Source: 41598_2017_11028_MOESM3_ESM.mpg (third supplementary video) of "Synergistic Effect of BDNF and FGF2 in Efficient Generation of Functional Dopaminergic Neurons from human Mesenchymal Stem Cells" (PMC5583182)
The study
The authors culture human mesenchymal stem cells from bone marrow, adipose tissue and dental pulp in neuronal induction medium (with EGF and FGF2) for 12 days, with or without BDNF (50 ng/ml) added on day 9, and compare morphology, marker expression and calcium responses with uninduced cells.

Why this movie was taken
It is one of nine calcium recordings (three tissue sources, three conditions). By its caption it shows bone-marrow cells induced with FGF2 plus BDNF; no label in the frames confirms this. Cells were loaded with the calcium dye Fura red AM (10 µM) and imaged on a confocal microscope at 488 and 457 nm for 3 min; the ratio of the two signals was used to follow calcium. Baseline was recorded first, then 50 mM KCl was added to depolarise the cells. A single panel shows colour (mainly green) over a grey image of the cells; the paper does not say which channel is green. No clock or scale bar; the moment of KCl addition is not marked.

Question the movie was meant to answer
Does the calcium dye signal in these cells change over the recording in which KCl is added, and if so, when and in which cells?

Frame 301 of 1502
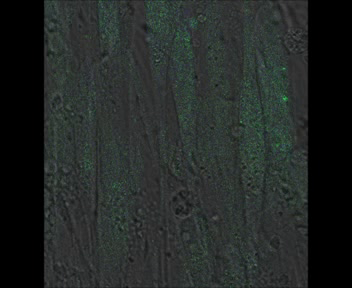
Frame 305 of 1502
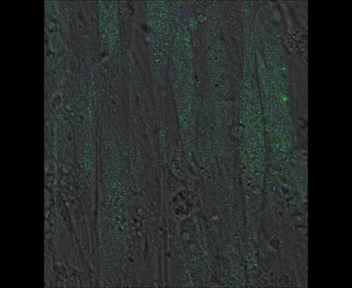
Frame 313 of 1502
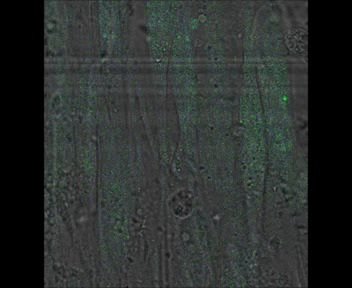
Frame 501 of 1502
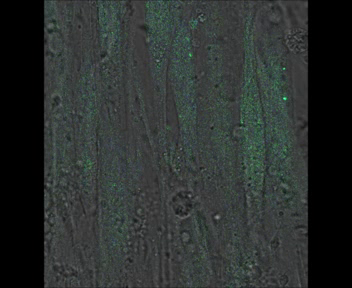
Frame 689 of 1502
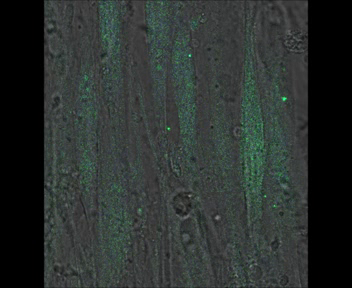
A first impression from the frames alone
A delayed, shared, transient separation of the two dye signals in nearly all loaded cells. Frames and earlier measurements: the stronger dye signal falls while the weaker rises, their ratio reaches about 16% below baseline near 50 s, and it largely recovers by about 75 s although nothing shows a washout. Known: voltage-gated channels open in milliseconds, and a calcium rise should push Fura red's two excitations apart. Inference: slow KCl mixing followed by calcium clearance, store release triggered by fluid movement, or an axial offset between the excitations during refocusing could each produce it. Nearly all loaded cells take part, whereas other work finds L-type current in only a minority of uninduced marrow cells. That favours either newly acquired channels, a non-channel route or an optical cause.

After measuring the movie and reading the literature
Added liquid briefly shifts calcium dye across cells
A few seconds after liquid is added, the two colours of the calcium dye move apart in all nine cell straps measured (seven of nine clearly above noise) and mostly come back together within about 25 seconds, which looks like the ordinary brief calcium rise the experiment was meant to evoke, although its cause was not tested.

First, what is missing: no movie has a NaCl, calcium-free, blocker or focus-step control, so the cause of this event cannot be tested. What is seen is the ratio change itself.

When the bath is disturbed near frame 305 the transmitted picture jumps, yet the colour balance stays at 0.541 for about 30 frames. Green then sinks about 5% while blue climbs, and blue/green is 17% up by frames 405-435. It is 4.5% above baseline by frame 630 and about 3% late. All 29 dye-bearing tiles rise, 23 of them by more than three baseline SD; all nine straps rise, seven clearly. "Nearly all cells" thus holds for straps, with two too noisy or small to count alone. The file appears to hold about one image per second for three minutes (inference), giving a delay of 4-5 s and a peak near 50 s.

The likeliest cause, about 70%, is a calcium rise: Fura red's two excitations move oppositely when calcium rises (at other wavelengths), and display scaling is excluded at matched intensity. Optics remain a real rival, about 17%. Focus drifts all along. A pure lead of one colour fits worse in eight of nine straps, but the transient shape was chosen after seeing the data. Almost no tile dims during the event, so an opposite-sign test is lacking, and M1 drifts with late ratio shifts of up to 12%.

Among five other movies a clear rise follows the disturbance in three (M4 10/12 tiles, M6 18/20, M9 7/7) and a weak one in two (M2 6/17; M1 0/12, pooled +7%). None returns quickly as this one does while staying bright. M4 is captioned uninduced adipose, whereas the paper says uninduced cells do not respond. M1, uninduced marrow, agrees better with the paper, since a 17% shift would have shown in its pooled trace. Channel acquisition is therefore neither shown nor refuted; the contrast with about 15% of undifferentiated marrow cells having L-type channels is correctly recalled but compares different assays.

The paper plots a delayed, transient rise of about 20% for this condition (Fig 6i). Its plunge to about half of baseline is not in this movie, and the marked addition falls at a different fraction of the record. The supplement calls Video 3 uninduced dental pulp, so even the label is uncertain. The group's 2014 paper reports the same kind of response. What is left as new is a count in one movie: an ordinary result.

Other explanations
1. Axial offset between excitations during refocusing: about 17% as main cause. For: drift from about 340; blue leads green in brightening straps; M1 late shift up to +12%. Against: a lead model fits worse than lag-0 plus transient in 8 of 9 straps (not D_top), although the transient model has one more shaped term and was chosen after seeing the trace; best lags scatter from -9 to 72 frames. Where green later falls fastest (11 tiles) the ratio goes to 1.014 against 0.981 elsewhere, not the drop a lead predicts, but the difference is small. Only 1 of 29 tiles is dimming by frames 600-700, so the early event offers almost no opposite-sign test.
2. Fluid movement, not potassium, as the trigger of the calcium rise: about 25% within the calcium explanation; cannot be tested. Shear raises calcium in mesenchymal cells (PMC4642269, abstract only).
3. Dye response to pH, dilution or ions: about 8%. Expected to persist without washout; here the ratio mostly returns, but it persists in M4, M6 and M9.
4. Bleaching, display scaling, compression: about 3%. Opposite-sign, mostly reversible, present at matched intensity.
5. Newly acquired neuronal channels: cannot tell. M4, captioned uninduced adipose, responds in 10 of 12 tiles, which speaks against a need for induction if its caption is right; M1, captioned uninduced marrow, responds little.

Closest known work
PMC4190371 (opened) is the nearest independent paper: same institute, human marrow cells, Fura red at 488/457 nm, 50 mM KCl; induced cells show calcium transients, uninduced no net change, and it notes that earlier reports differ for uninduced cells. Differs: no cell-by-cell count in the passages read.
PMC5583182 (source, opened): plots the delayed transient as one trace.
PMC6669004 (opened): review, functional L-type channels in about 15% of undifferentiated human marrow cells and under 1% of human adipose cells; patch clamp, not KCl imaging.
PMC4383592 (opened): Fura red excitations move oppositely on a calcium rise, in T cells.
PMC4642269 (not opened, abstract): shear raises calcium in mesenchymal cells.
Left as new: only the count (9 of 9 straps up, 7 of 9 above noise) and the near-return to baseline in this one movie.

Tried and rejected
Time-lead (axial offset) model: worse in 8 of 9 straps, not excluded in C_lowleft. My earlier argument that dimming straps behave oppositely to an optical lead is weak for the early event: 1 of 29 tiles dims by then. My earlier bound that drift alone gives about 7% or less is withdrawn: M1 drifts with up to +12% pooled late. Display nonlinearity: rejected by matched bins. Wave of onset: none resolved. Puncta as calcium-insensitive reference: 2 of 4 show a higher ratio at 405-450, the other 2 are flat or slightly lower, all noisy. Gap region: signal about 1 unit, unusable. Matching movies to Fig 6: only M6 looks alike.

